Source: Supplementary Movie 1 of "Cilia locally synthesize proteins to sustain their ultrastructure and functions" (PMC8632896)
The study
The authors work on cultured mouse ependymal cells, which carry many motile cilia (multicilia) on their upper surface, each cilium growing from a basal body. They ask whether proteins are made inside cilia, and what the RNA-binding protein Fmrp (gene Fmr1) does there.

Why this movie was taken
It follows multicilia in living cells after RNAi. Left panel: cell transfected with control siRNA (Ctrl-i). Right panel: cell transfected with an siRNA against Fmr1 (Fmr-i1). siRNA was given every three days from one day before serum starvation, which starts differentiation. Green: Centrin1-GFP, expressed from adenovirus, marks basal bodies. Magenta: siR-tub, a tubulin dye, marks ciliary axonemes. Spinning disk confocal; each frame is a 2D projection of a z-stack (0.5 µm steps, 15 µm deep, from ciliary base to tip). Filming began at day 7 and ran for 24 h, one stack every 10 min; clock in hours:minutes; playback 12 frames per second. Scale bar 5 µm.

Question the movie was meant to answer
What happens to the multicilia and basal bodies over 24 h in each condition, and do the two cells differ?

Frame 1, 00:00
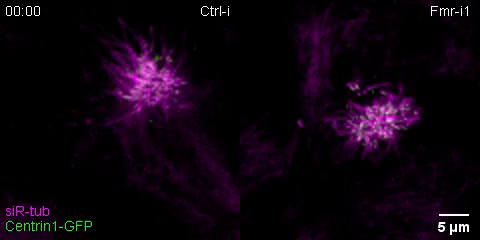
Each of these ependymal cells has built a multiciliary tuft at its apical surface, so at day 7 of differentiation the Fmr1-siRNA cell has not failed to make cilia. In such cells, dozens of basal bodies form in the cytoplasm, dock at the apical membrane and template motile axonemes, whose coordinated beating moves cerebrospinal fluid in the brain. Cortical actin and microtubules hold the basal bodies in a patch. A cilium keeps its length only while tubulin and other axonemal parts are replaced, by transport from the cell body and, the authors suspect, by translation within the cilium, where Fmrp could handle mRNAs.

In both cells Centrin1-GFP puncta crowd into one patch, intermixed with siR-tub-labelled axonemes. The control cell's cilia fan out as long processes, mostly toward one side; the knockdown cell's radiate from a compact tuft and look shorter, although tilt in a projection could foreshorten them. A few Centrin1-positive structures lie apart from the knockdown cell's main patch, possibly an early sign of loosened anchoring, or simply natural scatter. The faint fibres beyond the tufts are probably cytoplasmic microtubules.

The next 24 hours test maintenance: whether axonemes and their basal bodies persist together once Fmrp is depleted. One frame cannot show that.

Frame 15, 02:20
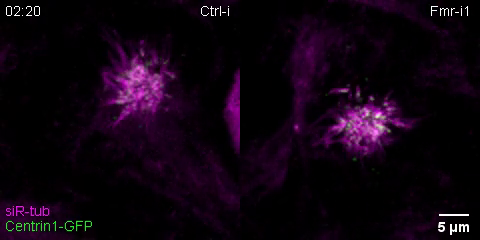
Both cells are still maintaining their multicilia: over these two hours neither loses its axonemes, and the Centrin1-GFP basal bodies stay gathered in one patch. What varies is the pose of the cilia. In the knockdown cell they are bundled at one time point and splayed at another, and the control's fan looks somewhat tighter by 02:20. Ependymal cilia beat many times a second, so stacks taken ten minutes apart catch arbitrary postures, and apparent shortening cannot yet be read as disassembly.

The knockdown cell's outlying structures are now easier to interpret. They resolve into a few separate, short siR-tub processes with associated Centrin1 signal, so they are probably cilia with their basal bodies, set at the patch margin. They shift and reorient but neither rejoin the patch nor clearly move away, which gives little support to progressive loosening so far. If Fmrp loss undermines upkeep, the effect is slower than this, as gradual depletion of ciliary proteins would predict.

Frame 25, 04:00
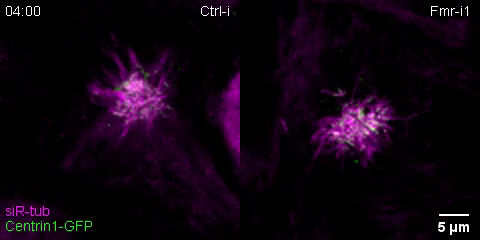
Both cells are still keeping their multicilia at four hours, with basal bodies and axonemes together in one patch. In the control, the fan that had looked tighter opens again into long, separated bundles. This supports the view that its apparent shortening was posture, not loss of axoneme. The knockdown cell's cilia also splay and regroup, with no sustained shortening.

The knockdown cell's outlying cilia need a small correction: they do not all stay apart. One pair remains separate and turns from lying parallel to a shallow V, keeping its Centrin1-GFP signal, while a neighbouring process comes to lie with its base against the patch and a third is no longer distinct from the margin. Basal bodies are probably shifting slightly within a pliable apical actin and microtubule network, although changing tilt could also close the gap in projection. Either way, nothing is detaching yet. The small dark gap near the patch edge at 04:00 is too recent to call basal-body loss.

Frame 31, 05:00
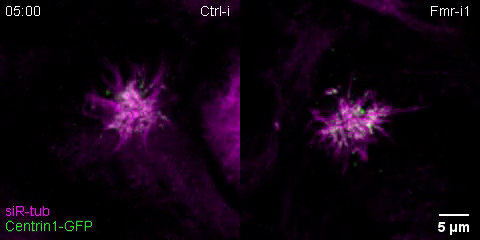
Both cells still hold their multicilia, with Centrin1-GFP basal bodies and axonemes together in one patch, so five hours in there is no wholesale disassembly. The knockdown cell still extends a long, thin cilium from one side of its tuft, showing that it can support full-looking axonemes. The gap near its patch edge has not widened, which argues against basal-body loss there.

The most suggestive change is in its outlying pair. The shallow V holds until about 04:20, then becomes a hook, a short bar and finally a compact body that still carries Centrin1-GFP. These cilia are either tilting upright or beginning to lose axoneme from the tip while their basal bodies remain; only failure to re-extend would favour the second.

Centrin1-GFP puncta without an obvious axoneme lie around both tufts, so they cannot be credited to Fmrp loss; they may be undocked centrioles or clusters of overexpressed protein. Beside the control, a strongly siR-tub-labelled neighbour spreads closer and dims, probably flattening.

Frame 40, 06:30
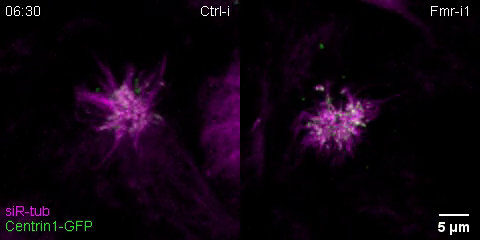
The knockdown cell's outlying cilia have mostly answered the question they raised at 05:00. The compact body opens into a hook by 05:20 and lies as a bar at 05:30 and 05:40, then looks compact, hooked and compact again. Axoneme lost from the tip would hardly reappear within 20 minutes and then come and go, so these short cilia are probably tilting and bending. They also keep their spacing from the patch as both shift about 3 µm together, which suggests that their basal bodies share the same apical cortex rather than drifting loose.

The main tuft sweeps into long bundles around 05:40 and looks shorter by 06:30, with its Centrin1-GFP puncta more exposed. Given how quickly posture changes, that is not yet evidence of shortening; a faint long cilium persists. The control keeps its long, splayed cilia and basal-body patch. So at 6.5 hours neither cell shows clear ciliary loss, and any Fmrp-dependent maintenance defect has yet to appear.

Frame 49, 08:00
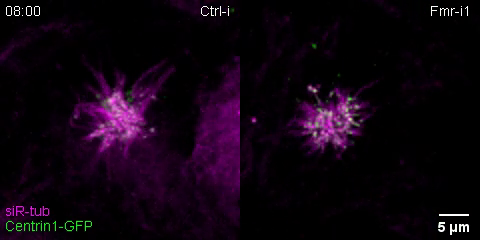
The knockdown cell shows that it can still support full-length axonemes: at 06:40 and 06:50 several cilia sweep out together to about 13 µm from the patch centre. The shorter look of 06:30 was therefore posture, not loss. By 08:00 usually only one such long cilium projects beyond a shorter fringe, so fewer axonemes may be long or more may be standing upright. The tuft's siR-tub signal is also lower, at about 80-85% of its starting value, while the control's is close to its own. Failing replacement of axonemal tubulin could begin this way, although dye retention or focus could contribute. The control keeps projecting long bundles. With Centrin1-GFP puncta still crowded in the knockdown patch, basal bodies are not being lost on a large scale.

The outlying pair again alternates between compact and hooked, and from about 07:00 a thin process links it to the tuft. The pair, the nearby isolated puncta and the patch all shift about 1 µm the same way, probably cell or stage drift rather than detachment. The control also has marginal Centrin1-GFP structures that change from short bars to spots, so such outliers, and their changes in apparent shape, are not specific to Fmrp loss.

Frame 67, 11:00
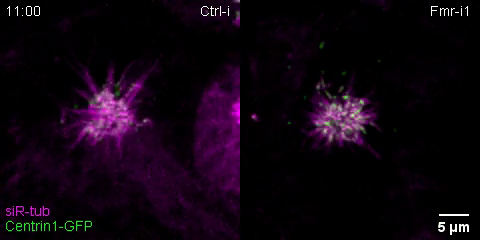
The control cell is maintaining long axonemes, while the knockdown cell's are becoming persistently shorter. Long cilia reaching about 12 µm from the knockdown patch centre are seen until about 08:50; afterwards the fringe mostly ends near 8 µm, against 10-12 µm in the control. A change held for about two hours is harder to attribute to beating alone and fits a gradual failure to replace axonemal proteins. The tuft's siR-tub signal also falls, to about three quarters of its starting value. The dye fades from the surroundings too, so fading may exaggerate the shortening. Persistently upright cilia remain an alternative: a longer process still projects at 11:00, on a different side from the one at 08:00, so at least some axonemes are intact.

In the knockdown cell, Centrin1-GFP puncta stand out more, partly because the reporter itself has become about 1.5 times stronger, yet basal bodies remain packed in a patch of unchanged size. If cilia are being lost, axonemes are going before their basal bodies. The outlying pair keeps changing pose and looks fainter by 11:00. A few additional faint, isolated Centrin1-GFP puncta appear by then, but only persistence would make them candidates for released basal bodies. The control also keeps a Centrin1-positive structure at its margin, alternating between spot and bar.

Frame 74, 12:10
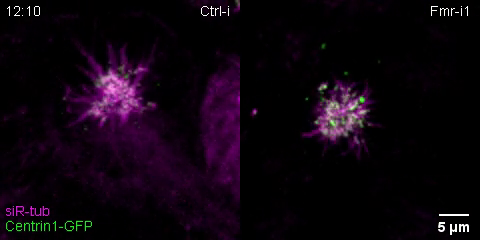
The knockdown cell continues to support only a short ciliary fringe, while the control keeps long axonemes. The knockdown's long process of 11:00 is already gone from view at 11:10, but thin cilia emerge elsewhere by 12:00 to 12:10. Its remaining axonemes therefore still change pose, and loss is at most partial.

The stronger change is in Centrin1-GFP. A compact, strong spot stands out at the knockdown patch edge by 11:10 and persists, larger than neighbouring basal-body puncta. The whole patch is also gaining signal, to about 1.7 times its starting value against 1.3 in the control, so the knockdown cell is probably accumulating more of the adenoviral reporter. The spot may be several basal bodies crowding together or, with so much Centrin1 present, a cluster of the overexpressed protein. The control also has a persistent Centrin1-rich elongated body, so this need not reflect Fmrp loss.

Of the knockdown's isolated puncta, those beyond one side of the tuft persist, while several fainter ones do not, so wholesale basal-body release is unsupported. The outlying pair draws into compact spots but keeps siR-tub signal. The control's whole tuft shifts about 3.5 µm, mostly between 11:20 and 11:40, with its basal bodies and cilia moving together, as expected if they share one apical cortex; stage drift may contribute.

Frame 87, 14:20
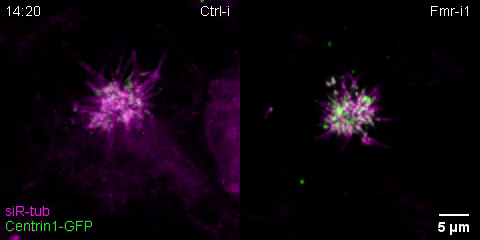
The knockdown cell is still keeping cilia, but its Centrin1-GFP is becoming less even and stronger, about twice its starting level against 1.3 times in the control. The cluster at the patch edge persists, and a second one builds up on the opposite side by about 12:50. Basal bodies may be crowding together where the cortical network that spaces them weakens, but pooled, overexpressed Centrin1 would look similar and the rising signal makes that at least as likely. At the margin, a siR-tub-positive clump with Centrin1 signal stands out by 14:00, probably a group of cilia on outlying basal bodies beside a narrow gap, so any loosening is local.

The knockdown's axonemes stay mostly short, with a few thin ones still projecting. Its outlying pair alternates between a compact spot and a V but stays about 6 µm from the patch centre, so it is not drifting away. A Centrin1-GFP spot without a visible axoneme enters from the edge of the field at 13:50, more than 20 µm from the tuft, and comes about 8-10 µm nearer by 14:20 if it is the same spot. It was therefore not shed by this patch within view; it may be mobile debris or a Centrin1 aggregate from elsewhere.

The control keeps its long cilia. Its marginal Centrin1-rich body is no longer distinct from the patch by 13:20, through reorientation or merging.

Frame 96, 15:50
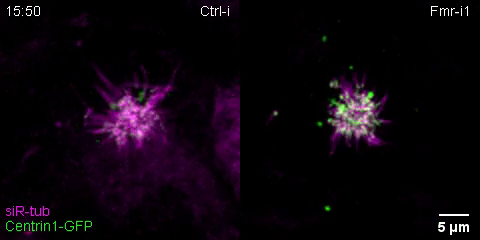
The knockdown cell may now be losing individual Centrin1-bearing structures from its patch. A compact Centrin1-GFP spot lies at the patch margin through about 15:10, then stands clear of it from 15:30, with a gap of roughly 1 µm and little siR-tub. A weakened cortical anchor could allow that, although a Centrin1 aggregate could also separate. On the opposite side, a fainter siR-tub-poor streak appears just outside the patch at 15:20. Faint puncta then appear progressively farther out, about 8.5 µm from the patch centre at 15:30 and 10 µm at 15:50. If they are one object, it moves too fast for an anchored basal body and is more likely a free fragment or aggregate.

Two puncta beyond the tuft also lie about 1-1.5 µm farther out than before. Most basal bodies remain packed together, and the axonemes are still a short fringe. The distant spot wanders back and forth, ending about 6 µm from its 14:20 position, so it is not fixed to the tuft's cortex. The outlying pair has drawn to about 1 µm apart and still carries siR-tub.

The control keeps its long cilia as the whole tuft shifts about 3 µm. Its Centrin1-rich body is distinct again, in a notch of the patch, which favours reorientation over the merging suggested earlier.

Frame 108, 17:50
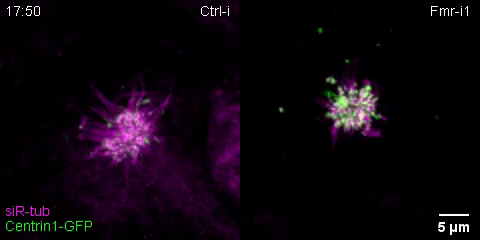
The knockdown cell keeps most of its basal bodies in a patch of unchanged size, while its marginal Centrin1-GFP comes and goes. The spot that stood clear at 15:50 stays separate at 16:10, then loses most of its signal by 16:20 and is almost undetectable by 17:50. Basal bodies are stable, so it has probably left the imaged depth or was a dissolving Centrin1 aggregate, which weakens my basal-body-loss reading. The distant spot is gone by 16:00. The faint punctum on the opposite side ends about 4 µm farther from the tuft.

The compact Centrin1 spot at one patch edge shrinks from 16:10 and soon blends into its neighbours, whereas the cluster on the opposite side persists, only slightly less distinct around 16:30. By 17:50 the patch's Centrin1-GFP is about 2.5 times its starting level, against 1.4 in the control, so pooled reporter could account for much of this clumping. The outlying pair ends about as far from the patch as it began and still carries siR-tub, so its cilia have not clearly been lost. A short bundle of cilia projects from the patch margin throughout.

The control keeps its long cilia, with one bundle extending sideways around 16:50-17:10. Its Centrin1-rich body turns into a bar beside small puncta outside the patch, so marginal scatter is not unique to Fmrp loss; the short ciliary fringe remains the clearer difference.

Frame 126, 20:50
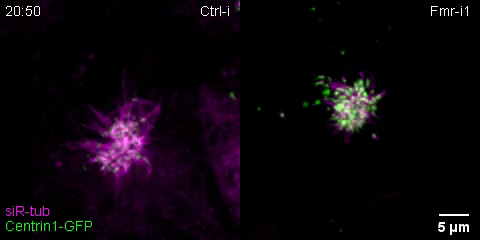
The knockdown cell is now losing more of its visible axonemes. The bundle of cilia that had projected from one margin of its patch thins to about three separate cilia by 20:00, and by 20:30 is reduced to short processes and one cilium off the patch, which shortens to a spot with a small tail by 20:50. SiR-tub signal around that margin falls by about two thirds between 18:20 and 20:20, more than elsewhere around the tuft. Axonemal disassembly is the likelier reading, although tilt could hide some cilia.

The patch keeps its size and its main Centrin1-GFP cluster. At the nearby edge, Centrin1-GFP puncta with little siR-tub become more conspicuous. One eases outward by about 1 µm from 18:50, and another, 3-4 µm beyond the patch, appears at 20:20 to 20:30 without being seen to leave it. Puncta farther out also end about 1-3 µm more distant although the patch barely moves, so drift cannot explain this. Loosened anchoring could produce such puncta, but so could aggregates of overexpressed Centrin1. The outlying pair stays about 1 µm apart, and both spots keep some siR-tub.

The control keeps long, bending cilia and a cohesive patch as its tuft shifts about 2 µm; its scattered Centrin1 puncta stay among the cilia.

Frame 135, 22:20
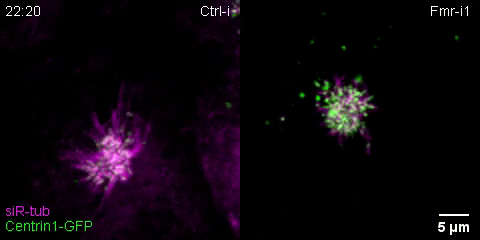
The knockdown cell is still keeping most of its basal bodies and a short axonemal fringe, and its marginal structures show more reversible rearrangement than continued shedding. The Centrin1-GFP puncta trailing from the patch persist but get no farther away; the outermost ends slightly nearer as the patch drifts about 1.5 µm. The marginal cilium that had shrunk to a spot lengthens, is compact again around 21:50, and by 22:20 is a siR-tub-positive process reaching the tuft, which favours tilting over axonemal loss for this one cilium. The outlying pair stays close together, with its two spots about 1.5 µm apart and still siR-tub-positive.

Isolated Centrin1-GFP puncta without visible siR-tub do appear beyond the tuft, one by 21:20 and another, more than 20 µm away, by 21:50. Both persist, but neither was seen leaving the patch, so they may be mobile Centrin1 aggregates rather than released basal bodies.

The control keeps long, bending cilia and a cohesive patch while its tuft gradually shifts about 3 µm. Axoneme length remains the clearer difference between these two cells.

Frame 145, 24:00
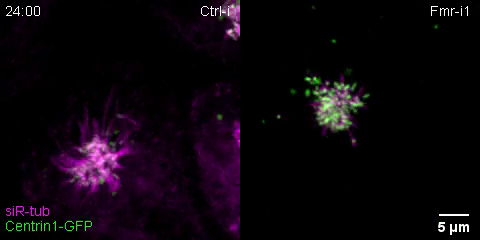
The 24 hours end with both cells still multiciliated, but the knockdown cell keeps only a short axonemal fringe around a mostly intact basal-body patch, while the control keeps long cilia. The knockdown tuft has about half the siR-tub signal it started with, the control's is unchanged, and both patches cover the same area as at the start. This fits gradual failure of axoneme upkeep better than wholesale basal-body release. The trailing Centrin1-GFP puncta align into a short chain but follow the patch's drift of nearly 2 µm without moving farther out. The chain includes the outlying pair, which still carries siR-tub. A punctum that lay beyond the tuft at 22:30 comes about 5 µm inward by 23:00 and settles beside the chain, so some of these structures travel towards the patch and cannot simply be basal bodies leaving it.

The control also has off-patch Centrin1: one marginal bar carries a thin siR-tub extension, suggesting an outlying cilium with its basal body, and small puncta reach the patch's opposite edge. Its tuft shifts about 2.5 µm as a neighbouring multiciliated cell comes into view, probably through monolayer movement or stage drift.

With one cell per condition and differences present from the start, the movie alone cannot prove that Fmrp depletion is the cause.

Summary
Ependymal cells anchor many basal bodies in the apical cortex, each supporting an axoneme that lasts only while its proteins are replaced. At 00:00 both cells were multiciliated, with Centrin1-GFP basal bodies packed in one patch. Until about 07:00 both mainly changed ciliary pose; at 06:50 the Fmr1-siRNA cell still threw out several cilia reaching about 13 µm from its patch centre. Long cilia then became rare, and after about 09:00 its fringe mostly ended near 8 µm, while the control's reached 10-12 µm. A marginal bundle of cilia was largely lost between 18:20 and 20:30. By 24:00 the knockdown tuft kept about half its siR-tub signal; the control's was unchanged.

The knockdown patch kept its area, so most basal bodies probably stayed. Its Centrin1-GFP rose about 2.5-fold by 18:00, against 1.4-fold in the control, with a strong edge spot from 11:10 to about 16:10 and an opposite cluster that lasted to the end. Probably the knockdown failed to maintain axonemes; Fmrp's proposed role in translation within cilia could explain this, but translation was not imaged.

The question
The movie answers this partly. Over 24 h the control kept long cilia and a cohesive patch, whereas the knockdown's cilia became short and sparse around a retained patch with an untidy margin. Comparing 00:00, 06:50, 11:00, 17:50 and 24:00 shows the difference best. Complete ciliary loss and wholesale basal-body release are not seen. In other ependymal cells, disrupting apical actin lets beating cilia detach with their centrioles [PMC5996024], while blocking Wnt signalling in zebrafish diminishes motile cilia and spares basal bodies [PMC7170879]; this cell resembles the second pattern. Tilt and fading siR-tub could exaggerate the shortening, and isolated Centrin1-GFP puncta may be aggregates. With one cell per condition, and cilia that looked somewhat shorter in the knockdown from the start, causation needs more cells, a second siRNA and rescue with siRNA-resistant Fmr1.

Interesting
1. The knockdown panel's siR-tub also fades outside the cilia, nearly vanishing by about 11:00, while control cytoplasm stays labelled. As Centrin1-GFP rises at the same time, focus loss alone is unlikely. Tubulin polymer may fall cell-wide, or dye retention may differ, so axoneme loss could be overestimated. Confidence: fading high, cause low. Test: fix at 24 h and stain acetylated tubulin.

2. Two spots in the 24:00 chain can be followed back to the outlying pair of 00:00 and still carry siR-tub, so they are not newly shed. The siR-tub-poor spots beside them became distinct later, and another punctum joined from outside at 22:40-23:00. This tempers the shedding reading. Confidence: moderate. Test: continuous tracking, then electron microscopy of the same cell.

3. A small siR-tub- and Centrin1-positive body stays roughly 10-15 µm from the knockdown tuft throughout. It could be a neighbour's primary cilium or a stray basal body. Confidence: persistence fairly high, identity low. Test: Arl13b, CEP164 and membrane labels.

